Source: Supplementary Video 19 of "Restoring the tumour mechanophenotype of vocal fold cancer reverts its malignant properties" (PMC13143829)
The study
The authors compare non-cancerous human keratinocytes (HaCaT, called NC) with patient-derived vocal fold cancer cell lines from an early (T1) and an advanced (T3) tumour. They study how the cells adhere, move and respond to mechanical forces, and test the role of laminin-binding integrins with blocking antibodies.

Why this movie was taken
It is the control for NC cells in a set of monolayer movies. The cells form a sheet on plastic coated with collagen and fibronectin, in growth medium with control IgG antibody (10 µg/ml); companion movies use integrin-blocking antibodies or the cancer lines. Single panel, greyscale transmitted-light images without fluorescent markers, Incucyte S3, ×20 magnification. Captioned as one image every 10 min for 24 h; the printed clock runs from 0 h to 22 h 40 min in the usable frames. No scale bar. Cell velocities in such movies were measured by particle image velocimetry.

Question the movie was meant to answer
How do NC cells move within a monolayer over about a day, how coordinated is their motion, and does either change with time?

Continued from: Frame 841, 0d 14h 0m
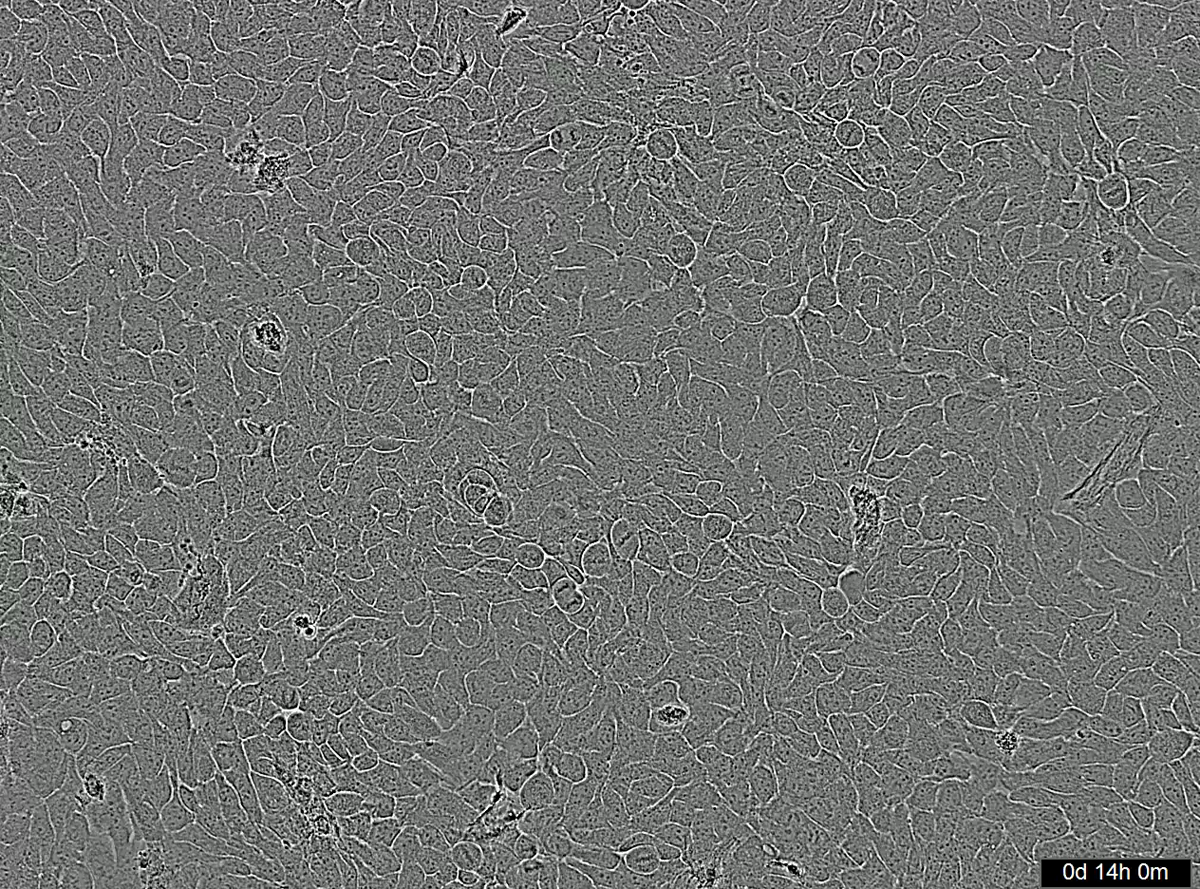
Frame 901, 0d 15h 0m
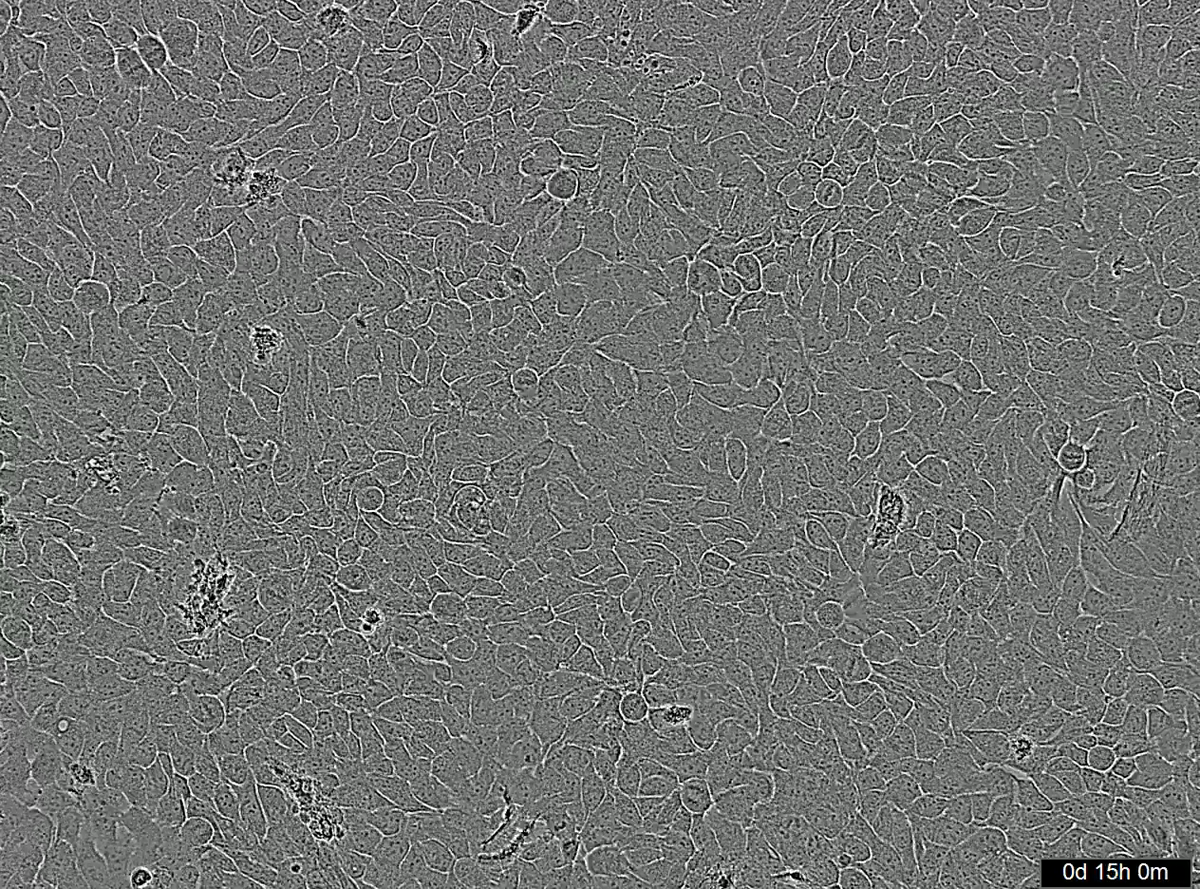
The sheet remains slow throughout, at about 0.3 cell widths per hour: the nested group shifts by about half a cell width and rounds up into fewer outlines. The clump beside the left-hand burst travels about one and a half cell widths past a nearly stationary neighbour, far more than the cells around it, so it is probably sliding. The fibre-like structure steepens and becomes fainter. A cell beside it rounds by 14:30 and stays round, soon showing a metaphase plate, with strands reaching its neighbours, so mitotic rounding may put those neighbours under local tension.

Flat polygons replace the rounded cells near the nested group, supporting division. A rounded cluster toward the upper right also mostly resolves, while paired plate-bearing cells near the left edge flatten by 15:00.

Death continues. A granular, vesicle-trailed patch becomes a spiky burst by 14:20 and stays in place, favouring cell disintegration over settling debris, and a lower-left granular body condenses into a dark ball. The compact ball near the earlier burst has lost its encircling outlines, weakening my suggestion of engulfment.

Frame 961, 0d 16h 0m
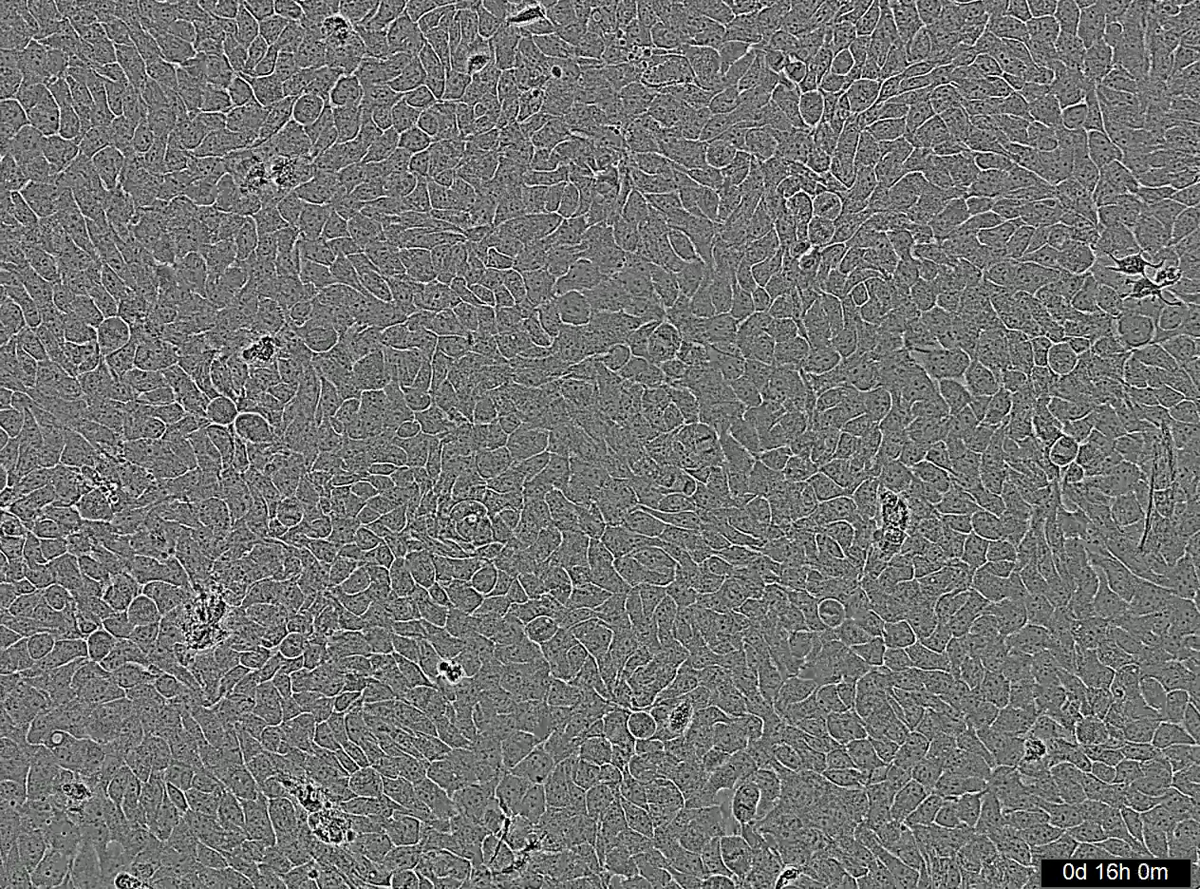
The sheet stays slow, at a little under 0.3 cell widths per hour, and the nested group and left-hand burst shift by less than half a cell width. The small dark clump beside the burst travels about two, fastest in the first 20 minutes, so it is probably loosely attached and says little about cell speed. The fibre-like structure returns near upright.

Division continues, but neighbouring mitoses now take very different times. Beside the fibre, the cell that rounded at 14:30 is still round at 16:00 with a plate visible almost throughout, about 90 minutes, whereas a second sphere that rounds just below it at 15:10 divides at about 15:50. Near the lower edge, a sphere beside a granular body has been round since about 14:50 and keeps its plate, while a neighbour rounds, forms a plate and divides between 15:10 and 15:40. Delay therefore affects single cells rather than whole patches. Below and left of the nested group, a rounded cell and a plate-bearing neighbour are both replaced by flat, compact cells between 15:30 and 15:50. Farther left, one sphere at 15:50 becomes two by 16:00; the first keeps its size, so a neighbour has probably rounded too.

Near the right edge, a granular body gives way by 15:50 to dark, spiky bodies, probably a cell breaking up.

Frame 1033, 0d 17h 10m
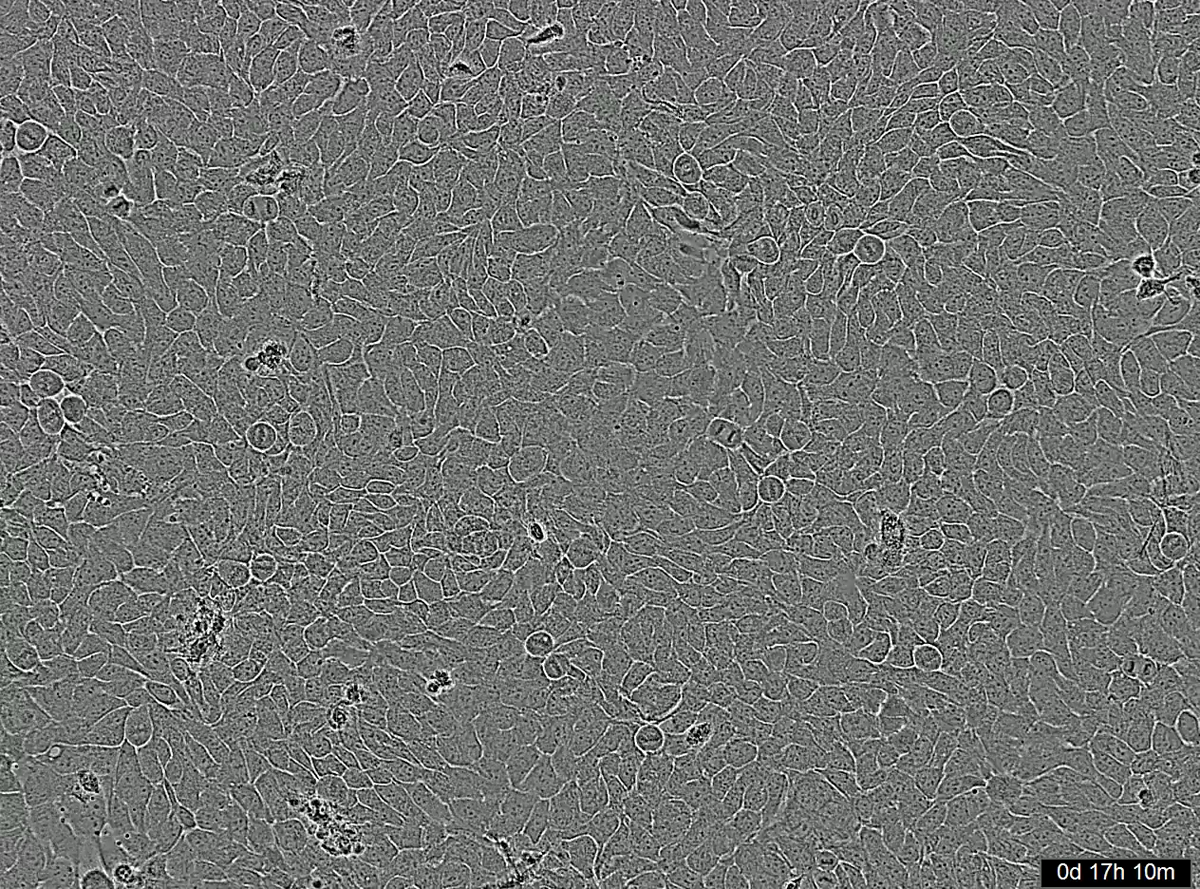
The sheet stays nearly stalled: in 70 minutes the nested group, central clump and left-hand burst each shift by only a third to half a cell width in much the same direction, which slow flow or stage drift could explain. The nested group's outer outlines grow fainter, but a ring still surrounds its core.

Proliferation persists despite the stalling, and rounded cells are now more numerous. Just left of the nested group, two adjoining spheres seen at 16:10 stay round until 16:40, then give way to compact polygons by 17:00. Of the pair farther left, one sphere vanishes by 16:20, while the other stays round throughout and shows a plate from 16:30. The sphere beside the granular body near the lower edge is the same cell as before and has now kept a metaphase plate for almost two hours. Such a hold, with chromosomes aligned but not separating, suggests that the spindle checkpoint has not been satisfied; in other epithelia, stiff confinement prolongs mitosis and damages spindles [PMC7063569], though crowding is unproven as the cause here.

The spiky bodies near the right edge compact, favouring cell death, while new granular bodies left of the central clump could be dying cells or fresh daughters.

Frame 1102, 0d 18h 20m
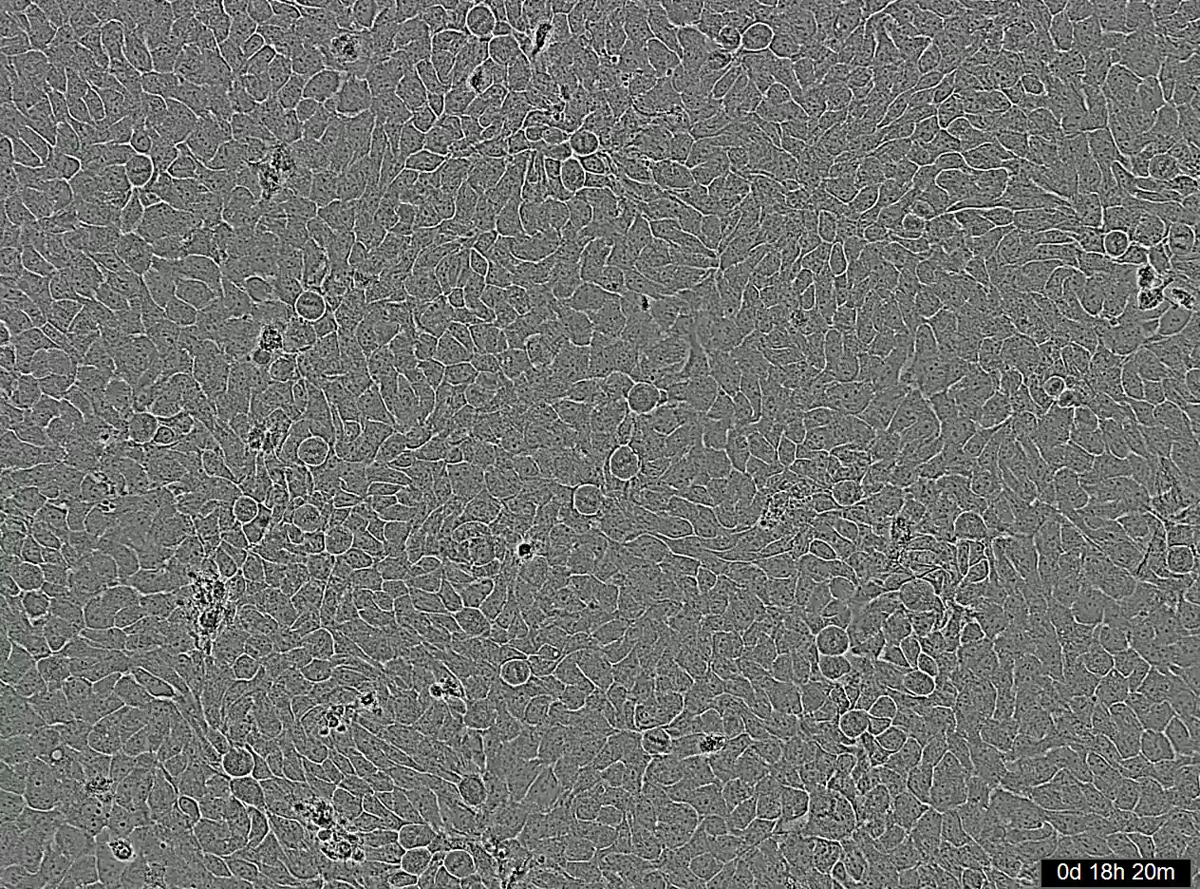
The sheet stays nearly stalled, and most visible change is now local remodelling around dividing and dying cells. The nested group shifts only a fraction of a cell width in 70 minutes and the left-hand burst about half. The nested group's concentric outlines remain recognisable.

Near the left edge, two of three spheres around a phase-bright space give way to smooth cytoplasm by 17:40. The third stays round until 18:00, shows what look like two separated chromosome sets, and is flat by 18:20; daughters and neighbours probably close the space together. The sphere beside the lower-edge granular body does not divide: the same cell has now held its plate for about three hours, against roughly 30 to 60 minutes for most mitoses here, so it is arrested rather than merely slow. One beside the fibre is also still round, though there successive roundings could look alike.

Granular patches appear by 17:50 both near the divided cell left of the nested group and right of centre, and persist, probably as new deaths. More rounded cells gather right of centre, so slow flow has not stopped proliferation.

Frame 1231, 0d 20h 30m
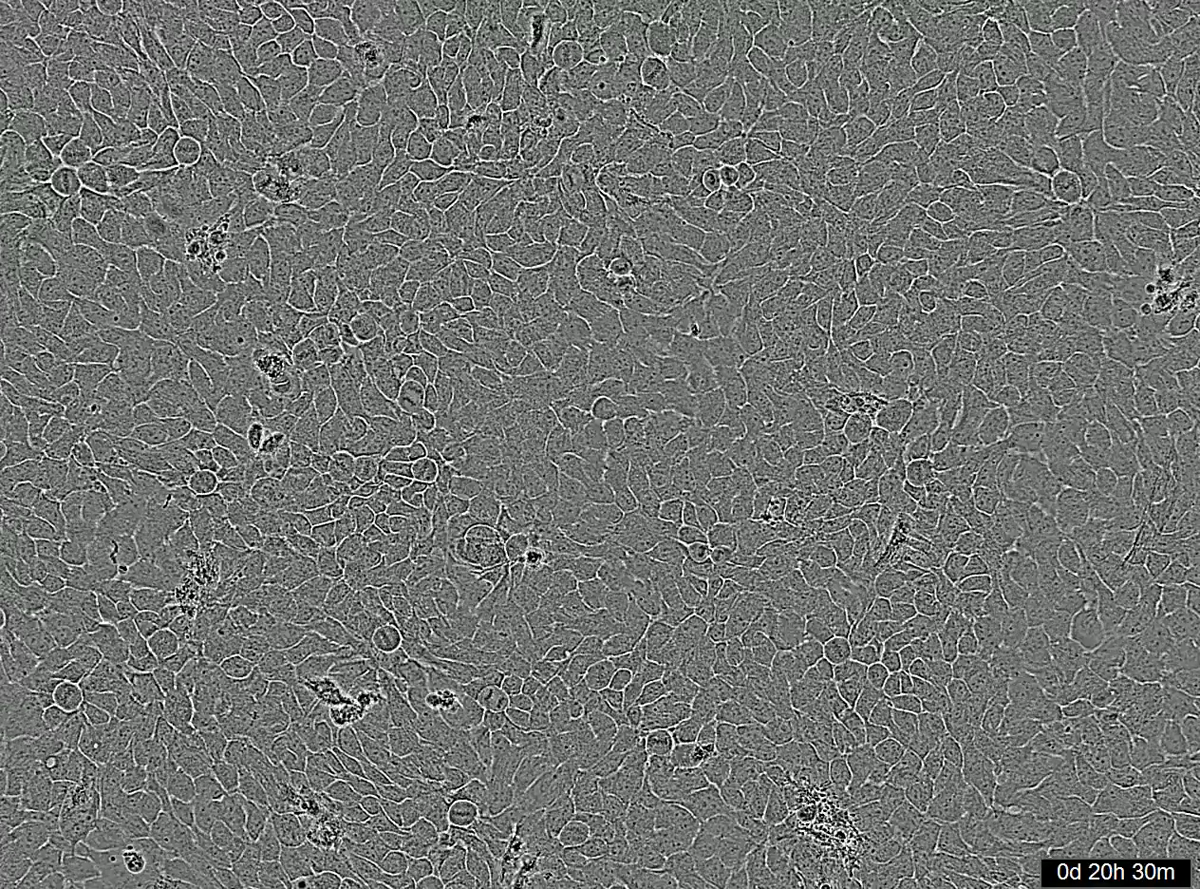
The sheet remains nearly stalled, at about 0.2 cell widths per hour, yet its cells keep dividing and dying. Over 130 minutes the nested group hardly moves and the left-hand burst shifts about half a cell width. One granular patch right of centre becomes a narrow, oblique streak; the cells around it move too little to stretch it much, so compaction or turning of dead material is more likely.

Most of the rounded cells right of centre give way to compact polygons, supporting division and tighter packing. Near the lower-left edge, the sphere on which long cells converged is gone by 19:00, while new spheres farther left mostly flatten by 19:40. Fresh metaphase plates below the nested group show that proliferation continues despite the stall. The lower-edge cell, however, remains arrested with its plate, now for over five hours.

The granular patch above and left of that group condenses by 19:20 into a sharply outlined, lobed body that persists, supporting my reading of death. Near the lower right, a spiky, granular burst appears between 20:00 and 20:30 beside or at the site of a rounded cell; a cell has probably disintegrated, possibly during mitosis, though settling debris is not excluded.

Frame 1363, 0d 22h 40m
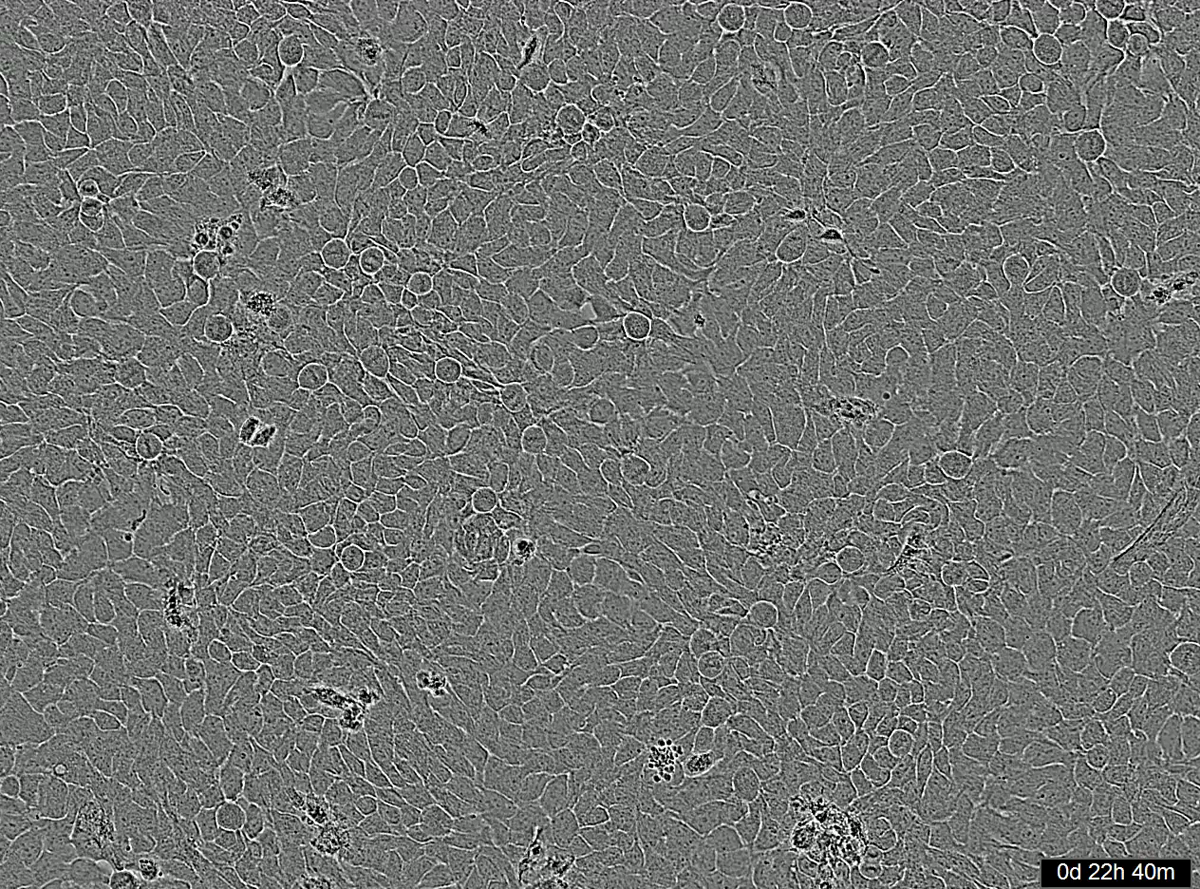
The sheet ends the movie nearly stalled, at about 0.2 cell widths per hour in every region: in 130 minutes the nested group and left-hand burst shift only a fraction of a cell width, whereas around 4 to 6 h the nested group covered about one every 40 minutes. Crowding and strengthening adhesions could explain this slowing, but the movie cannot separate them. The lobed dead body above and left of the nested group stays almost in place. A beaded granular body just above it moves between one and two cell widths in steps; an early step follows division of a rounded cell beside it, so respreading daughters may push it.

Proliferation continues: several earlier spheres flatten, and many new ones gather above the nested group by 22:40, with elongated cells converging on one.

The arrested cell beside the lower-edge granular body ends in death. It stays round, with its plate recognisable in most images until 22:10, turns granular at 22:20 and is a cluster of beads by 22:30, probably apoptotic fragments. It had been round for more than seven hours. Cells held in mitosis are known either to die there or to slip out undivided [PMC3006339]; this one died. The lower-right burst gathers into vesicle-like bodies, favouring disintegration over settled debris.

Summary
The HaCaT sheet works as a connected but fluid tissue that gradually stalls. Its cells probably pull on the matrix through integrins and share that force across junctions, so they flow together. The sheet starts confluent or nearly so, with thin margins suggesting room to spread. It first speeds up, from about half a cell width per hour to a little over one at 4–5 h, while its cells become closely aligned. Between about 3 and 7 h the shared heading turns by roughly 45°, so cells change direction together. From about 6 h all regions slow, to about 0.3 cell widths per hour by 12 h and 0.2 at the end. Streaked and granular material slides and pivots over the cells and is a poor guide to their motion. Cells divide throughout: they round up, form plates and flatten again, often within 30–60 minutes, and daughters and neighbours keep the sheet closed. Rounded cells fluctuate about twofold and are somewhat more numerous late than at the start, so proliferation outlasts flow. Packing looks tighter in places. Dying cells and granular remains also accumulate, so crowding reflects a balance of division and death.

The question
NC cells move collectively, and both speed and coordination change. Image-based velocity mapping gives a median speed that doubles by 4–5 h and then falls about sixfold. Alignment (1 means that all cells move alike) rises from about 0.8 to 0.93 at 4–6 h, then drops to between 0.5 and 0.75 from 10 h. The tracked nested group agrees: about four cell widths by 5 h 40 min, nearly three more by 9 h 20 min, and less than one over the last 7 h 40 min. Speed falls before alignment does. The shared motion changes smoothly, so stage jitter does not explain it, although slow drift cannot be excluded; one whole-field shift at 11:50–12:10 is probably stage repositioning. Late alignment is uncertain because speeds approach the measurement limit. In the companion IgG movie of T3 cells, the same measurement shows no slowing and much weaker alignment (about 0.2–0.55), so these behaviours differ between the two sheets filmed. Elsewhere, quiescent HaCaT sheets given EGF start to flow in long-range alignment [PMC12866692]; whether medium started the early acceleration here is a guess. The cause of slowing, and any integrin role, need the whole companion set and replicates.

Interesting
One cell near the lower edge rounds by 14:50, holds a metaphase plate from about 15:20 to about 22:10, and breaks into beads by 22:30, while its neighbour divides within about 40 minutes. Another, beside the fibre, keeps a plate for about 90 minutes. The arrest and death of the first are well supported; their cause is not. Confinement, a spindle defect or damage could do it. Histone-labelled cells, timed at several seeding densities, would show whether crowding lengthens mitosis.

The nested group keeps its concentric outlines for over 22 hours, although they vary. It could be a cell-in-cell structure, or a whorl of cells wrapped around one another. Its persistence is well supported, its identity is not. Membrane labelling with confocal sections would distinguish them, and a lysosomal marker would show whether an inner cell is being digested.

The fibre-like structure pivots repeatedly, once by about 50° in 10 minutes (13:20–13:30), while the cells around it turn by only a degree or so. It is therefore probably loose material resting on the sheet, caught and released by the cells or moved by the medium. I am confident that it does not report cell rotation, but not of what it is. Washing before imaging, or confocal sections with an actin label, would show whether it lies above the cells or inside them.

